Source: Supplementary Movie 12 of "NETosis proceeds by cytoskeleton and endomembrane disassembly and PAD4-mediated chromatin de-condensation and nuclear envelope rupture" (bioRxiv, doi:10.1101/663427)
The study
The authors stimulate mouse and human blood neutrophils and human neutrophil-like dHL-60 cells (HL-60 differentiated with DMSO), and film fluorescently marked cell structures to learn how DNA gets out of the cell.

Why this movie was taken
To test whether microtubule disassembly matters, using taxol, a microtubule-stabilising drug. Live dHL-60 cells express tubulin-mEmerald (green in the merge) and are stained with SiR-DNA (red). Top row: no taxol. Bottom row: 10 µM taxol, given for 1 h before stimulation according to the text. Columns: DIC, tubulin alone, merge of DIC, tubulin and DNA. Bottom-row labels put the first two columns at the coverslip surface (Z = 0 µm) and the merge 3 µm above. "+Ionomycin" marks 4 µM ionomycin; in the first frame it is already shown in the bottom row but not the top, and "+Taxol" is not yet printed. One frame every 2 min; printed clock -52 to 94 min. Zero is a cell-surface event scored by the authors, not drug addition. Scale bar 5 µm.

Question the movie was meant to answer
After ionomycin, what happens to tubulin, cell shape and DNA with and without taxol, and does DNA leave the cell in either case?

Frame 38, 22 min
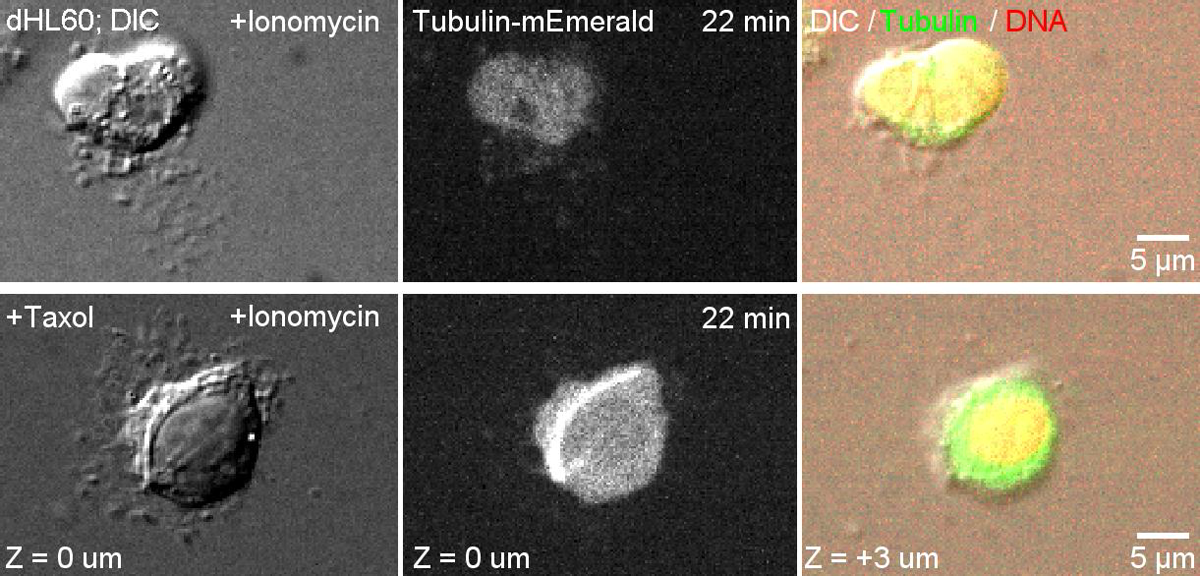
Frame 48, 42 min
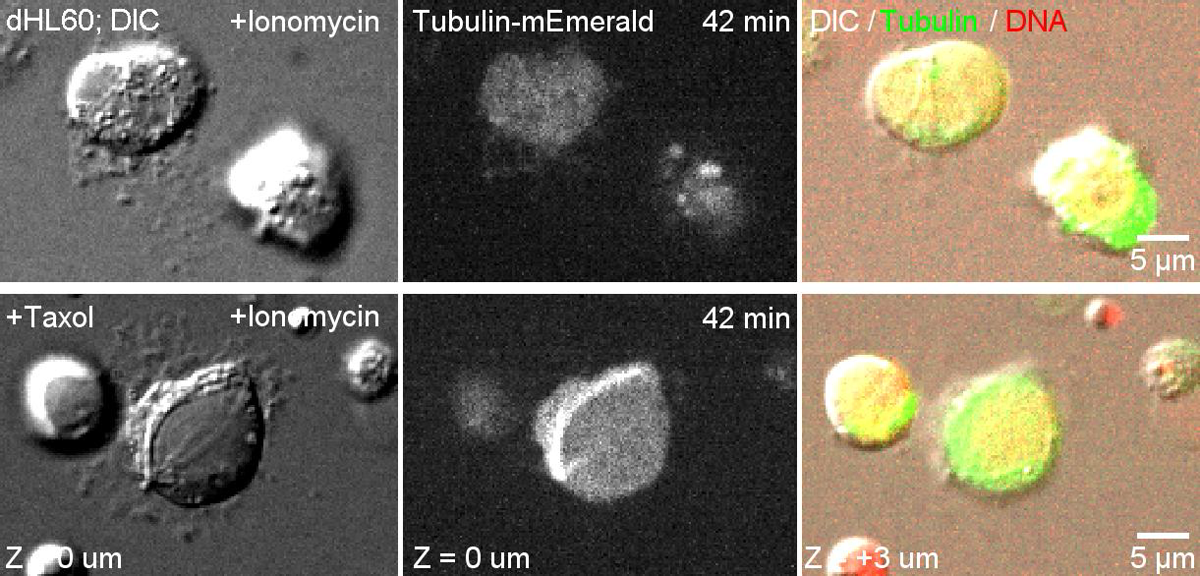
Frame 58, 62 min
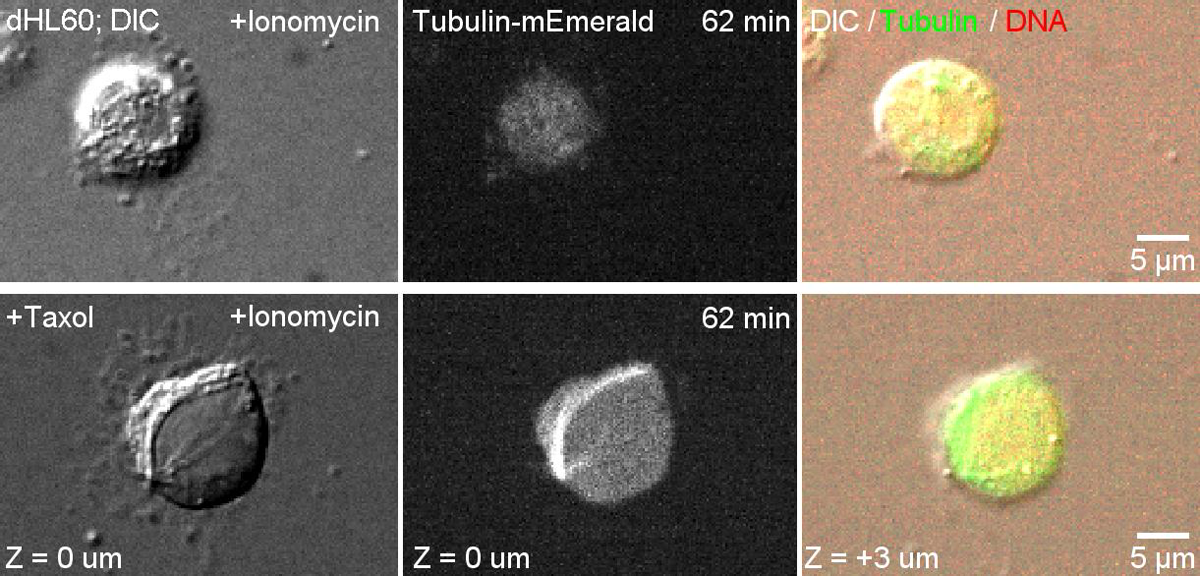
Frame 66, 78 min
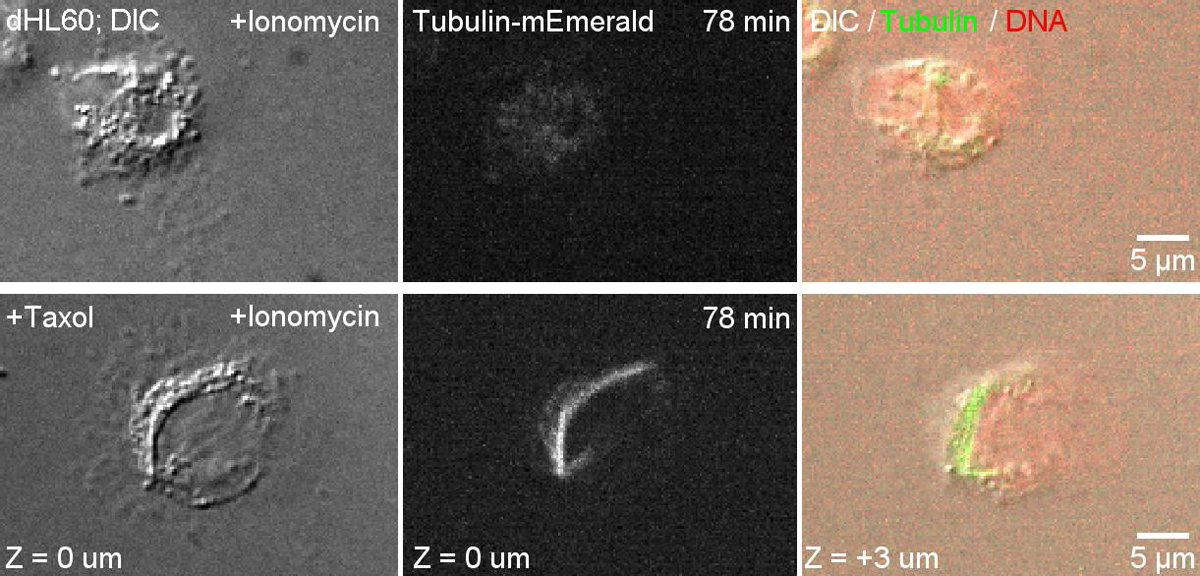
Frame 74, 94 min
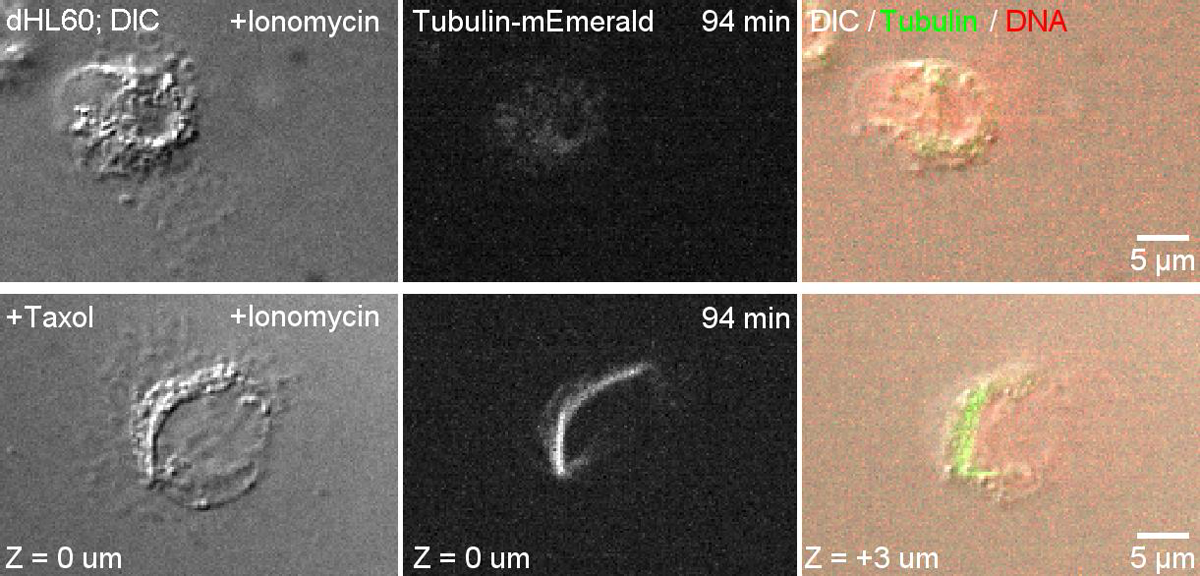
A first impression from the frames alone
The bent bundle does not straighten when the cell bursts. Frames: the bundle keeps nearly the same arc, end positions and short side branch across rupture (64 to 66 min) and to 94 min, although the diffuse tubulin and much of the cell content are lost. Knowledge: microtubules are stiff and bent ones tend to recoil when the load is removed. Inference: either the bundle is pinned along its length to an insoluble remnant (the granular DIC crescent follows it, perhaps intermediate filaments, cortex or organelles), or its curvature became permanent through crosslinking or lattice remodelling during nearly an hour of bending. Pressure in the living cell was therefore not what held it curved.

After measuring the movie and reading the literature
Bent microtubule bundle keeps its curve after rupture
In the one taxol-treated cell filmed, a thick curved bundle of microtubules kept its shape, within about a twentieth of its bow, when the cell ruptured, but part of the cell stayed around it, so it may never have been free to straighten.

The deciding test is missing: nobody cut this bundle or dissolved what surrounds it, so why it stays bent is inferred. What is seen comes from one bundle in one taxol-treated cell.

That bundle curves round the swollen nucleus. Between 64 and 66 min the cell opens: diffuse tubulin falls from 115 to 40 grey levels against a background near 32, and red signal appears outside the right edge. The bundle does not spring straight, as the first reader said.

A plain fit misleads. Radius seems to drop from 9.4 to 8.0 µm, as if the bundle bent further. Loss of haze around a partly saturated bundle shifts the fit. With haze added back, post-rupture frames read 9.29 µm, against 9.36 µm measured before. Images with the bow scaled to 0.95 or 0.90 read 9.61 and 10.13 µm, so any change is about a twentieth or less. From 66 to 94 min the shape is steady, and tips, side branch and the stripe 3 µm higher stay put.

Was the bundle set free? Probably not. The granular crescent outside it keeps more of its texture across rupture (0.85) than the right rim (0.37) or lower rim (0.61), and stays at 0.92 until 94 min. DNA leaves on the far side and much red signal stays in the hollow of the arc. In Movie 13, one of one cell, the membrane remains a round shell with one hole; Fig. 4A shows the same.

Some measurements go the other way. The crescent does change at rupture, from 0.94-0.98 to 0.85, though debris outside the cell dips too. The untreated cell in this movie changes more when it ruptures, to 0.66 and later 0.49, so I do not claim that ruptured cells in general keep their form. Movie 13's shell widens by about 4%.

Embedding or confinement by the remnant is my best explanation (about 0.7); a permanently set curve remains possible (about 0.18, or 0.15 for the strong form that would survive release). The first reader's statement that pressure did not hold the bundle curved is not supported, because the load was not shown to vanish.

The paper reports taxol bundles and unchanged DNA release, but no bundle shape in the text and figures read. The nearest paper opened shows bends held by transient pinning in living cells. What is left as new is one bundle that kept its arc through rupture.

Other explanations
1. Set curvature: crosslinking, sliding within the bundle, or growth along a curved boundary made the arc the rest shape. For: already curved by 2 min and no recoil. Against: no load-free state was seen, so untested. About 0.18.
2. Relaxation within 2 min to a new steady shape: before and after agree within about 5% of the bow. About 0.04.
3. Straightening out of plane: tips, branch and the Z=+3 µm stripe stay, but only two planes exist. About 0.05.
4. Taxol crystals coated with tubulin, which can mimic bundles: the structure bends smoothly and tubulin shape changed earlier (a check and supplied frames). About 0.03.
5. Frozen or spliced frames: excluded, noise differs every frame.
The first reader's closing claim, that pressure was not what held the bundle curved, is not supported: it assumes that the load vanished. Pressure may have bent it and remaining material may then hold it.

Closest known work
Nearest opened: PMC4790857 (passages): bends in single microtubules of living LLC-PK1 cells are held at pinning points and relax when these release, usually within a minute. Same: local attachment can hold a bend. Different: living cells, dynein force, no taxol bundle. Left as new: a taxol bundle keeping its arc for 28 min through NETotic rupture, in 1 cell.
PMC11572716 (passages): displaced microtubules recoil only partly, and coupling to surrounding cytoplasm is argued; living cells, no rupture.
PMC6138659 (passages): docetaxel did not alter PMA NETosis; bundle shape not mentioned in passages read.
PMC2194920 (passages): taxol crystals mimic bundles.
Abstract openings only: PMC4657045, PMC5860797. The published version, PMC7132277, was not readable.

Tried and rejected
Top-hat polar trace: sagittas jumped between about 3 and 5 µm, replaced by a Gaussian-plus-step fit. Apparent tightening at rupture: haze and clipping. Slow tightening from 40 to 64 min: not claimed, haze and saturation change too. My earlier statement that the crescent matches across rupture as well as ordinary neighbours is withdrawn: with shift correction it dips. My earlier statement that ruptured cells in general keep their form is withdrawn: the untreated cell changes more. Movie 11 shell correlations are spoiled by jitter, labels or fixed search boxes (a check gives 0.64-0.72 for adjacent frames in row 3), so only the by-eye view is used. Searches for severed, extracted or isolated bent microtubules found nothing closer, within the open collection only.

